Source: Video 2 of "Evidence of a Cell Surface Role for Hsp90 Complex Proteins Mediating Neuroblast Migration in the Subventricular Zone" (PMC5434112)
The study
The authors culture small explants of the subventricular zone (SVZ) from newborn (P0-P7) Swiss mice in Matrigel. Neuroblasts migrate out of these explants over one another, in chains. The authors test whether chaperones (Hsp90, Hsp70) and the co-chaperone HOP/STI1 have a part in this migration, using antibodies and chemical inhibitors.

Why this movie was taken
It is the time-lapse for the antibody against Hsp90, added to the medium of explants after one day in culture. It is transmitted-light imaging with no fluorescent marker; grey levels show cell relief only. The text describes a 'before' and a 'treatment' recording, about 2 h 30 min in total or each (wording unclear), one frame per minute. The file probably joins the two one after the other; the frame where the antibody is added is not known. No clock or scale bar is visible in the frames supplied. The treatment is inferred from file order, frame count and the text, not from a printed label.

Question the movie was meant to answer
Does adding anti-Hsp90 antibody change how the cells move and how the chains are arranged, and if so how?

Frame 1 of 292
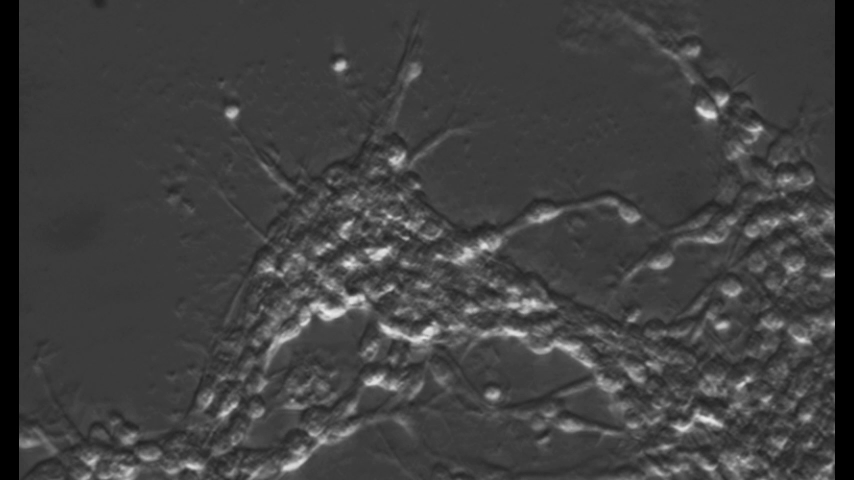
Neuroblasts born in the postnatal SVZ are leaving the explant here and crawling along one another rather than along a separate track. In the brain, such chains carry new interneurons through the rostral migratory stream to the olfactory bulb. Each neuroblast normally extends a leading process, grips its neighbours or the matrix, then pulls its nucleus forward using microtubules and actomyosin, so speed depends on balancing adhesion against release. Hsp90 is mainly a cytosolic chaperone, but other migrating cells also expose or secrete it, where it can act on surface receptors and matrix proteases. An antibody in the medium should hardly enter living cells, so it mainly tests that outside pool.

At this first time point, presumably before antibody, the explant has already built a connected network: a thick arch of packed somata leaves the dense cell mass, and thinner chains join it, enclosing cell-free gaps. Elongated cells strung along a slender side branch have the shape of migrating neuroblasts, while fine processes reach from the top of the arch into open Matrigel, some with a soma near the tip. A few isolated round cells could be pausing, dividing or dying. One frame cannot show speed or direction, so this arrangement is the baseline.

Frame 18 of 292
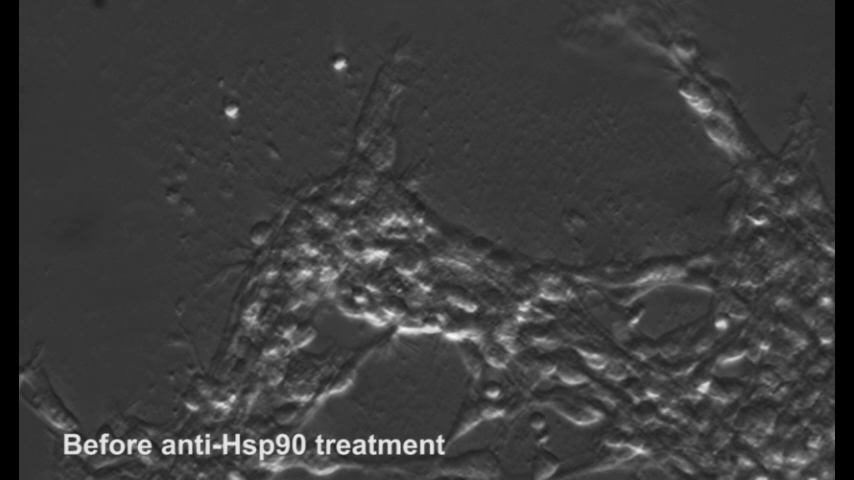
Before any antibody, as the label now confirms, the neuroblasts are fully motile and keep rebuilding their chains, over roughly 17 minutes at the stated frame rate. The slender side branch meets cells from the main mass and within minutes becomes part of a broad bridge, closing most of the gap there. Beneath the arch, thin chains merge into its rim or the neighbouring strands, leaving a wider gap with straight edges. Such merging needs contacts that form and release quickly; the straight edges suggest actomyosin tension, though force is not measured here.

At the apex, fine lateral processes withdraw while a thicker protrusion with somata at its base extends into the Matrigel, consistent with leading processes probing before cell bodies follow. Round cells in the upper chain also give way to elongated, aligned ones.

The isolated round cells stay put, so this is not stage drift. One of them, which I had linked to a process tip, remained after that process withdrew, so it was probably a separate, inactive cell.

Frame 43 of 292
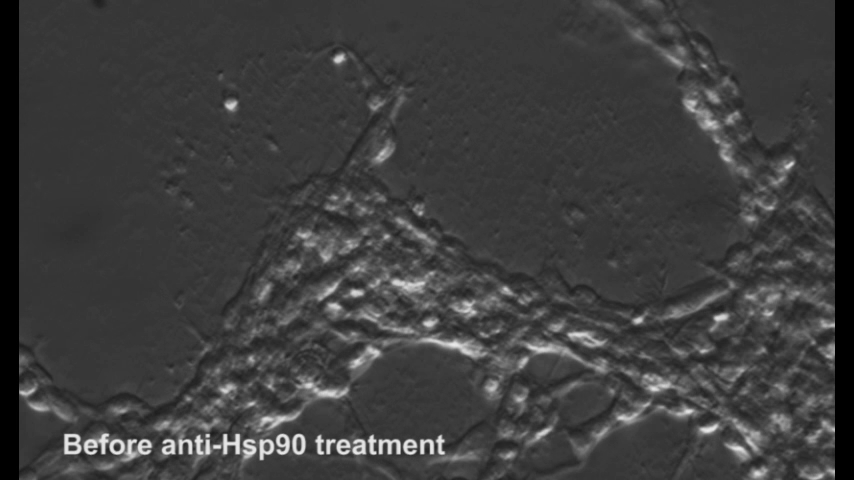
Still without antibody, the neuroblasts keep exchanging neighbours while the network as a whole persists, over about 25 minutes at the stated frame rate. Beside the main gap, the smaller opening first widens, then fills as its dividing strand joins the arch. The enclosed gap within the bridge also closes, while others open below it. The main gap's upper rim is now a smooth concave arc, consistent with tension along linked cells, though crowding could also shape it.

At the apex, extension is not steady: the thick protrusion I described shortens, then a slimmer process re-extends and two somata occupy it, separated from the packed mass. This fits repeated probing followed by nuclear advance, probably by actomyosin and microtubule pulling. A fine process now reaches the stationary round cell, which still does not move.

The outlying chain becomes more densely filled with rounded somata, suggesting cells are entering it, although their direction is unresolved. Baseline behaviour therefore already includes gap closure, retraction and rounding, so none of these alone would indicate an antibody effect.

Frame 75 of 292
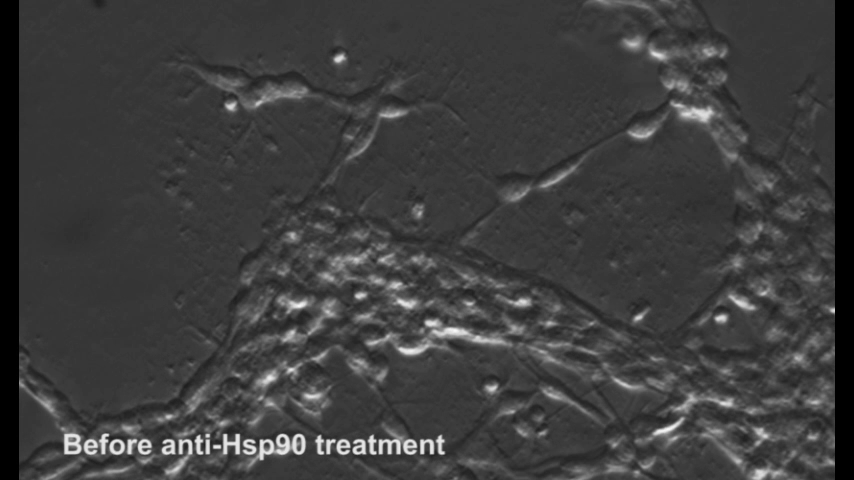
Still untreated, neuroblasts leave the arch and cross open Matrigel to build new chain links, so they do not need a pre-existing chain to follow. From the arch's upper rim, one cell sends out a fine process and its soma follows. A second soma trails behind, and over about 27 minutes the process reaches the outlying chain, leaving a taut, beaded bridge. At the apex, a slender process probes sideways past the far round cell, then several somata move out along it. For some eight minutes this group holds the stalk only by hair-thin threads, bunches beside the round cell, then strings out again as the link thickens. Process first, soma after, supports the probe-then-pull cycle, probably microtubule and actomyosin driven. The leaders presumably serve as substrate for followers.

The round cells remain inert: the process I saw touching one simply passed by.

Elsewhere the network loosens. The broad bridge beneath the arch breaks into thin strands, the arch's lower rim loses its smooth curve, and space opens beside the dense mass. Somata round up where the new bridge meets the outlying chain. Thinning and local clustering are therefore also baseline behaviour.

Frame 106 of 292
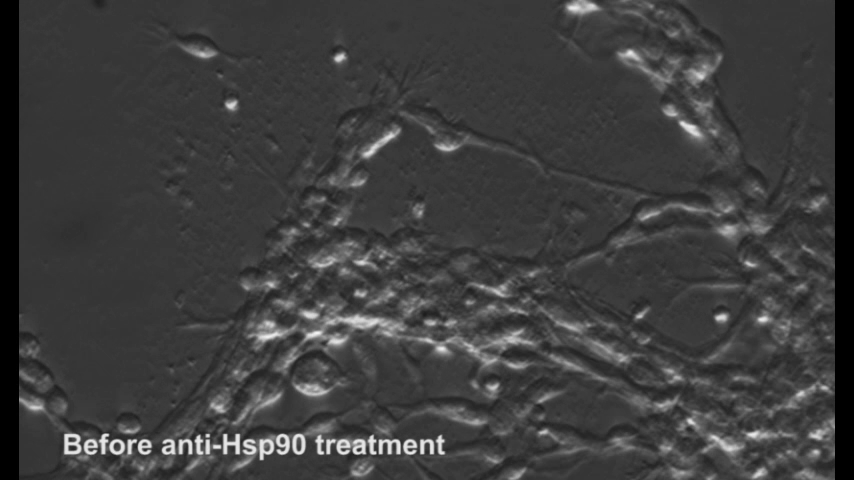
Still untreated, neuroblasts abandon one outward route and build another, so chain direction is decided step by step. The apical group splits within minutes: most somata pull back into the stalk, leaving the tip cell alone and weakening my suggestion that leaders draw followers along. That cell keeps its leading process but makes little net headway over the next 25 minutes, perhaps for lack of neighbours to grip.

Meanwhile a process from the apex contacts the trailing soma of the bridge. That soma moves off the bridge onto the new thread and back a little toward the apex, is held to the bridge only by a fine thread by about frame 87, then returns and rejoins it. A second soma follows from the apex and merges into the bridge's cells; a third sets out, then hesitates, while the stalk thickens with rounded somata. A new contact can therefore briefly turn a cell around, probably by offering it another surface to pull on. The bridge's two attachments also slide toward the dense mass, probably by adhesive zippering or contractile pulling.

Beneath the arch, the gap first clears, then elongated cells cross it again. A large rounded body stays put there; no division is visible. Retreat, isolation, reversal and rounding therefore all occur before antibody.

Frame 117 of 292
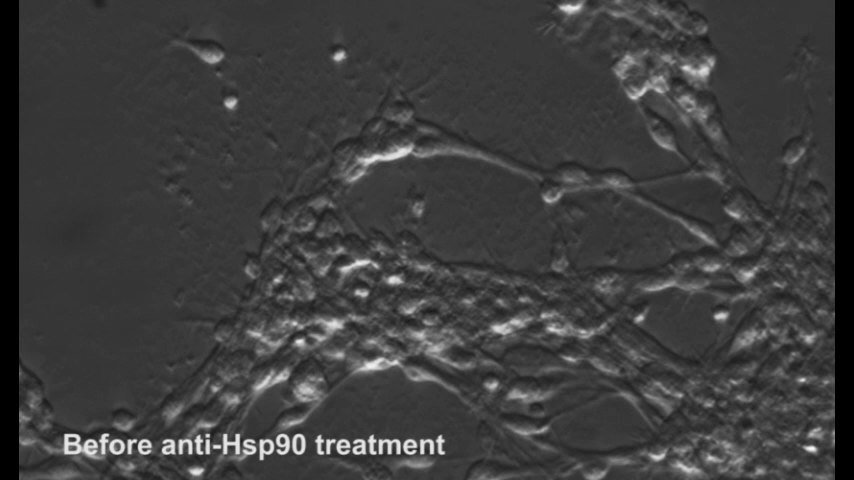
Still untreated, neuroblasts turn a single link into a branching junction within about 11 minutes, so chain routes split as readily as they merge. The soma I described as hesitating on the bridge resumes its advance and joins others midway, leaving a nearly bare thread behind. Some of these cells may have entered from the opposite end; their identities are not certain. The bridge then forks, one arm reaching the outlying chain and the other the dense mass. Contact with an elongated cell near the chain precedes the fork, so processes probably adhered there before being pulled taut.

That elongated cell moves up into the outlying chain, while another soma leaves the dense mass along a process into open Matrigel. The solitary tip cell shortens its rear but gains no ground outward.

Beneath the arch, crossing cells withdraw or merge and the lower rim becomes concave again, consistent with tension. The large rounded body changes outline without dividing. Traffic is therefore still brisk and bursty before antibody.

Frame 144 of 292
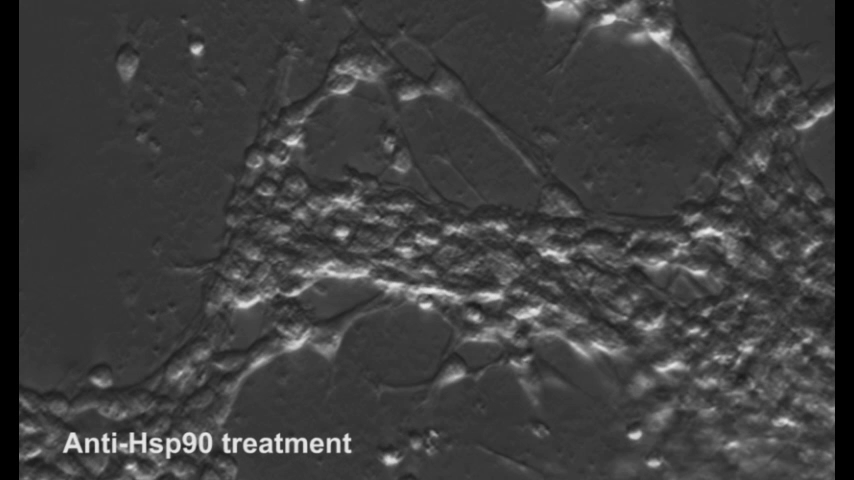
Up to the last untreated frame, neuroblasts are folding the forked bridge back into the arch while sending out a new group. The bridge first loses its arm to the outlying chain, then settles along the arch's upper rim within about 20 minutes, consistent with adhesive zippering under tension. Meanwhile, a soma follows a process beyond the apex, others join it, and the cluster gains a side strand to the arch, so leaders can sometimes draw followers. The solitary cell, earlier stalled, now moves sideways, then turns back toward the explant, showing that isolation does not stop migration.

The antibody label appears between the last two sampled frames. All landmarks shift together, so the field was repositioned. The apex persists, but it now connects to the rim through a long strut, and new openings separate strands beneath the arch. These changes probably include an unrecorded interval, so they cannot yet be attributed to anti-Hsp90. Stretched cells and fine processes remain, which argues against immediate wholesale detachment or process collapse.

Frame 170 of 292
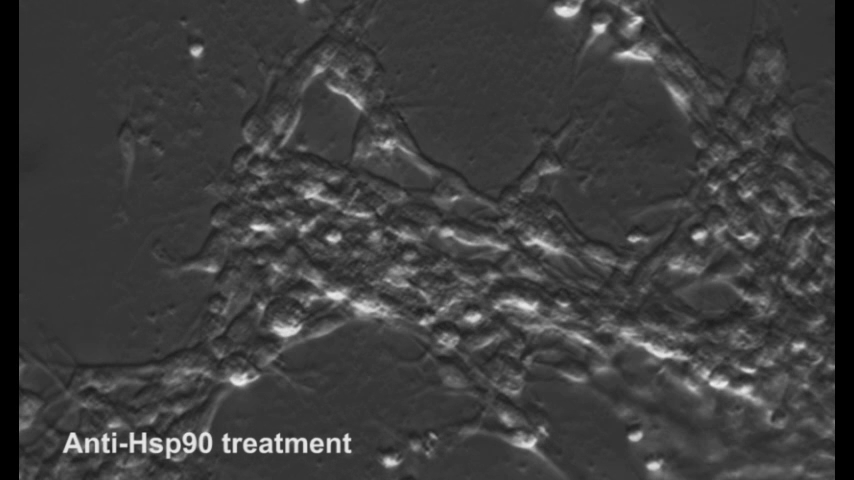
With anti-Hsp90 present, neuroblasts keep dismantling and rebuilding links, with no arrest over about 26 minutes at the stated frame rate. The long strut and apex fold down into the arch, then cells raise a new loop from it, first as thin processes and then filled by somata. Beneath the arch, the lower strand zips into the rim and closes the gap between them, leaving a smooth concave edge, as before treatment. A cell there moves outward, and others follow into a new branching chain tipped by a long process.

A soma leaves the outlying chain, grips the arch's rim with a leading process and comes to rest just above it. Its trailing process stays fixed to the outlying chain as a taut thread for about ten minutes and frays only as the interval ends, so adhesion at both ends can hold. One isolated cell stretches and moves toward the level of the arch.

Adhesion, traction and release therefore still work. Extracellular Hsp90 may be dispensable for them, or the antibody may act slowly or bind incompletely in Matrigel. A subtler loss of directional persistence would require tracking. The large, granular rounded cell seen beneath the arch before treatment is still at the rim, undivided; it could be dying or a microglial cell, since ameboid microglia accompany neuroblasts in newborn mice [PMC9910579].

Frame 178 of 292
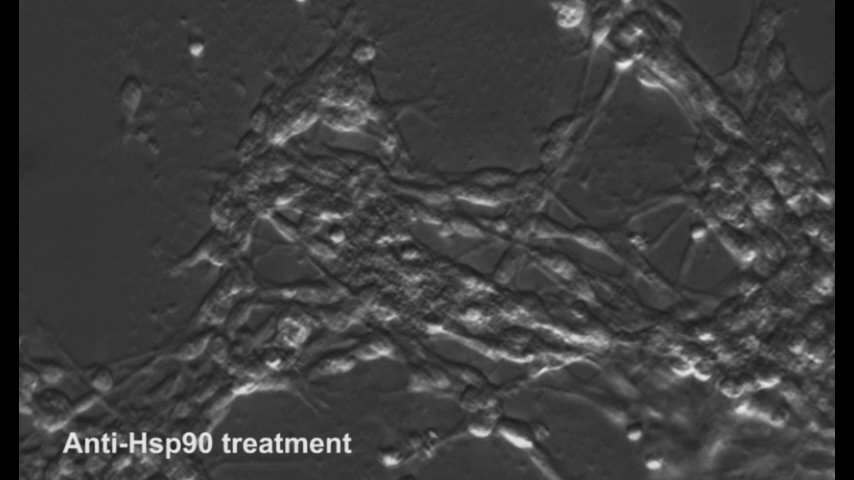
Under anti-Hsp90, the neuroblasts now loosen side-to-side contacts through much of the arch, faster and more widely than in the untreated loosening I described, though still without mass detachment. Within about eight minutes, mostly in the last three or four, the packed body separates into strands of elongated somata with cell-free slits between them, while the fixed round cells hold position. Weaker cell-cell adhesion could do this, as could lateral pulling or cells simply leaving; the movie does not distinguish these, and one episode cannot establish an antibody effect.

Outreach continues. A process from the upper rim meets the outlying chain within the first few minutes, and somata advance partway along it as straight, apparently taut processes span the gap. At the apex, somata crowd into the recent loop and nearly close it. The isolated cell loses its long leading process and reverses: its soma holds until about frame 174, then slips back outward by roughly two soma widths and becomes oval, as if the front lost its grip. The large granular cell remains rounded and undivided.

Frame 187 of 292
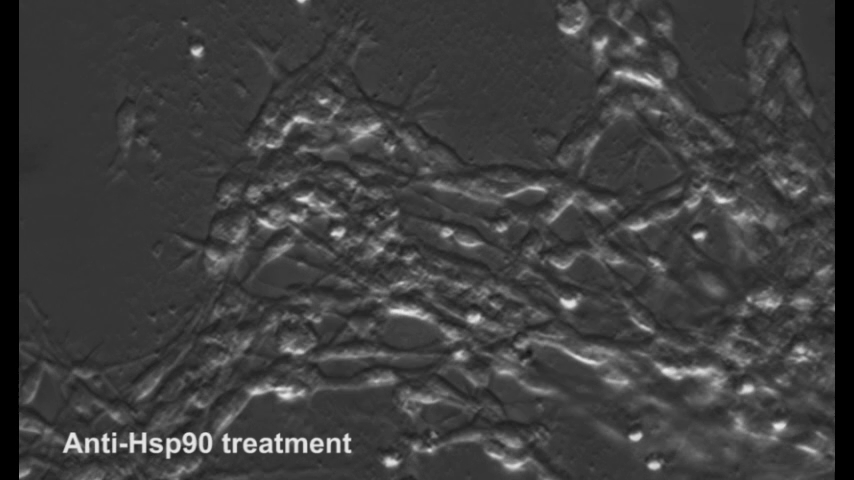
Under anti-Hsp90, the neuroblasts carry the loosening further: over about nine minutes the arch becomes a mesh of separate strands, with new slits opening through its middle and beside the dense mass. They still grip and pull. Somata fill the bridge from the outlying chain, turning it from bare processes into a short, thick leg, and elongated cells join its base to the dense mass. Chains are therefore being redistributed into thinner links, not simply falling apart. Weaker lateral adhesion could cause this, but so could cells spreading in depth; part of the dense mass goes out of focus, so thinning there is uncertain.

At the apex, the protruding soma is lost from the tip while tufts of fine processes splay into the Matrigel, so probing continues without visible soma advance. The isolated cell backs away for another minute or two, then turns round: it grows a process toward the explant's level and its soma follows, regaining much of the lost ground. More small rounded bodies appear within the mesh; some may have been uncovered by thinning, and neither death nor division is shown.

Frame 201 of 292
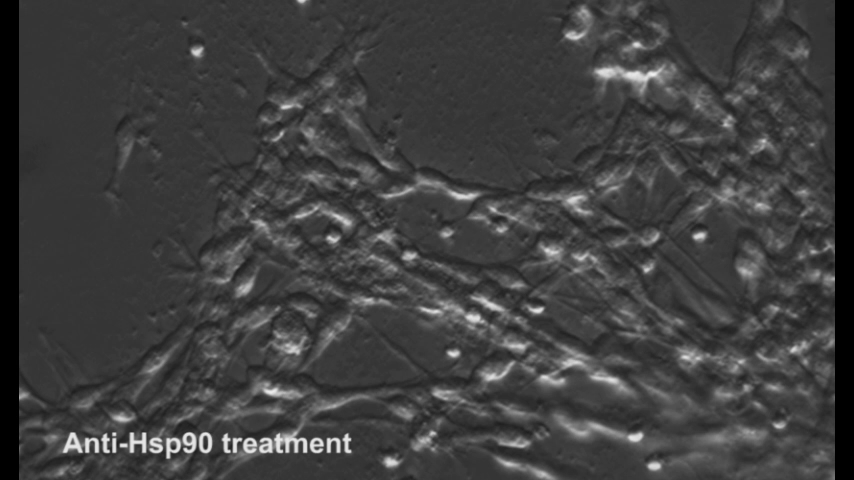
Under anti-Hsp90, the neuroblasts begin gathering the loose mesh into fewer, larger cords, so side-to-side adhesion is not simply lost. Over about 14 minutes, many fine strands merge into a slim upper rim, a diagonal cable and a lower strand, leaving wider gaps. The gap above the lower strand grows gradually and is finally crossed by one thin process. Cells probably zip together and pull, as before treatment. This weakens my suggestion of lasting loss of lateral adhesion, although overlapping cells at different depths complicate the count.

Beside the dense mass, cells and processes fill much of the triangular opening behind the bridge leg, merging it into a broad slope. Nearby, straight, parallel processes span another gap, suggesting firm grip and tension.

At the apex, somata move up behind the splayed processes, so the earlier lack of soma advance was a pause. The isolated cell strengthens its process toward the explant's level and its soma creeps after it by about one soma width. The large granular cell remains undivided.

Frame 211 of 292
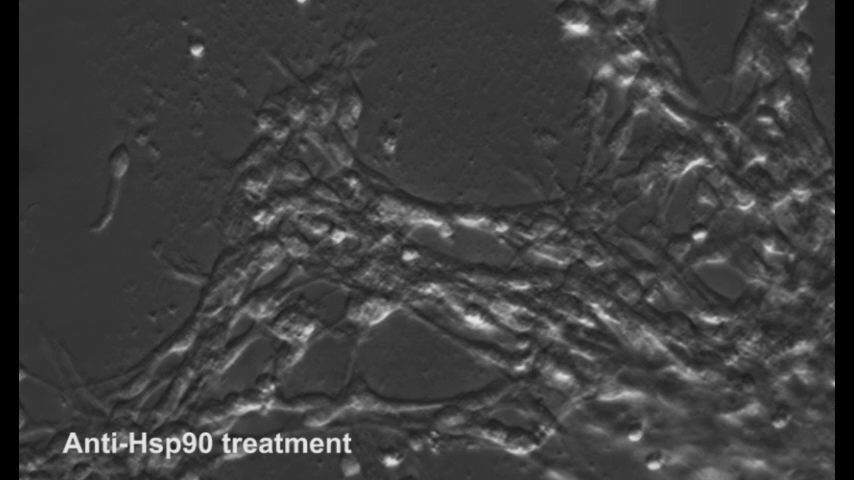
Under anti-Hsp90, the neuroblasts keep zipping strands together, which again argues against a general loss of lateral adhesion. Over about 10 minutes, the process crossing the lower gap thickens, stays taut, then abruptly swings into the diagonal cable in the last two minutes. The cleared gap takes on a smooth, rounded edge, as expected if linked cells pull on their contacts. The upper rim also thickens and smooths, and the gap beneath it narrows. The rim meanwhile starts to draw inward, by about one soma width, while fixed bodies in the Matrigel do not move; contraction of the cords or cells crawling back could do this.

Near the outlying chain, cells do the reverse: the broad slope I described reopens from about midway, and the thick bridge leg thins to fine processes as somata leave it. This resembles untreated remodelling, so it is not evidence of an antibody effect.

The isolated cell extends its process further toward the explant's level, but its soma creeps less than one soma width, so the process leads and the body lags. At the apex, the splayed processes mostly shorten without somata advancing. The large granular cell loses its round outline late on and looks elongated, without visible division, although overlapping cells could contribute.

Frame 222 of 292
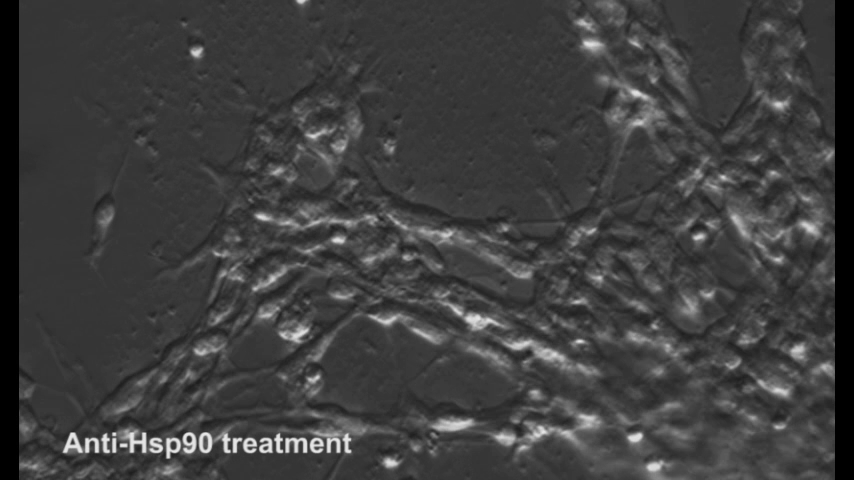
Under anti-Hsp90, neuroblasts still complete the migratory step in which the soma follows its process. The isolated cell's soma holds position for about six minutes, then slides into the process it extended earlier, leaving a thin trailing thread behind it. This pause-and-jump fits nuclear advance driven by actomyosin and microtubules, and it needs no neighbour to pull on.

Chains also keep sorting their contacts. The upper rim splits: a cord of somata swings down from a bare, straight thread, and the gap beneath reopens late. Beneath the arch, a crossing process slides sideways toward the dense mass and becomes fainter, while the lower strand straightens and a small opening in it zips shut. The leg to the outlying chain narrows to one taut process. Openings inside the dense mass change too, though overlapping depths limit that reading.

The large granular cell looks round again, so its earlier elongation was transient or caused by overlap. All this resembles untreated remodelling; any antibody effect on speed or direction still needs tracking.

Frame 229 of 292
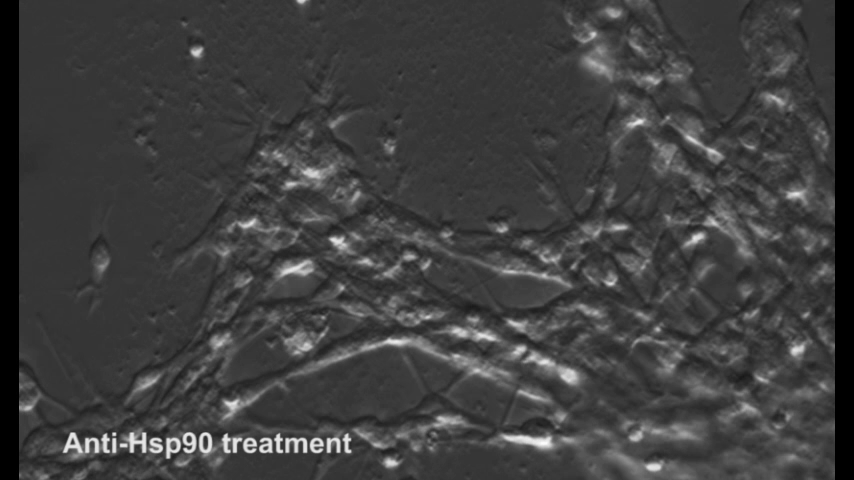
Under anti-Hsp90, neuroblasts turn a branching strut into one long, taut cord, so grip and traction still work together. Beneath the arch, the rounded soma at the strut's foot slides outward along the lower strand, slowly at first and then in a quick run over the last few minutes. The strut stretches behind it and swings into line with the diagonal cable, giving the gap a nearly straight upper border. The soma could be pulling the cord or being carried by its neighbours; either way the contacts hold under apparent tension. New fine processes now cross this gap.

At the apex, somata crowd in and close the loop's opening, while processes keep splaying outward. The straight thread along the upper rim disappears as cells gather there. The rim itself recedes by about one soma width, leaving stationary round bodies at its outer edge, so it is the chain cells that are moving inward. The leg to the outlying chain shortens and broadens at its base.

The isolated cell's soma continues its advance and its trailing thread shortens, completing the rear retraction that its earlier jump lacked. The granular cell becomes angular only in the last frame, without division.

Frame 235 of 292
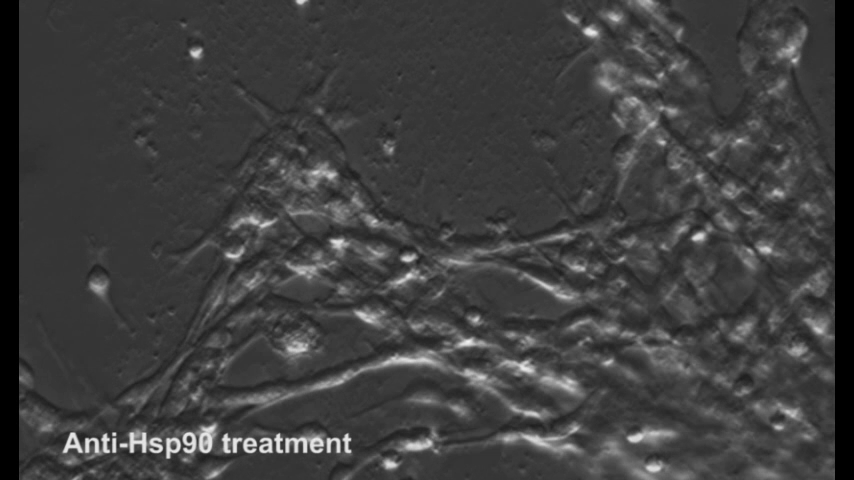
Under anti-Hsp90, the neuroblasts exchange fine cross-links for fewer, thicker cords, so contacts still release and re-form within minutes. Along the upper rim, cells gather into a slim, straight cord toward the outlying chain, with a second arm curving below it, while the thin process across the gap beneath disappears. This forked, taut arrangement suggests adhesive zippering under tension. Beneath the arch, the fine crossing processes fade within three or four minutes. A curved strand then appears late above the lower strand, probably cells peeling away from it, although blurring leaves a change in depth possible.

At the apex, many short processes give way to a few longer ones, without somata advancing beyond them. The isolated cell again moves toward the explant's level, its soma rounding behind a clear leading process, so solitary movement persists. The granular cell regains its round outline, making its angularity transient; it still does not divide. None of this resembles arrest.

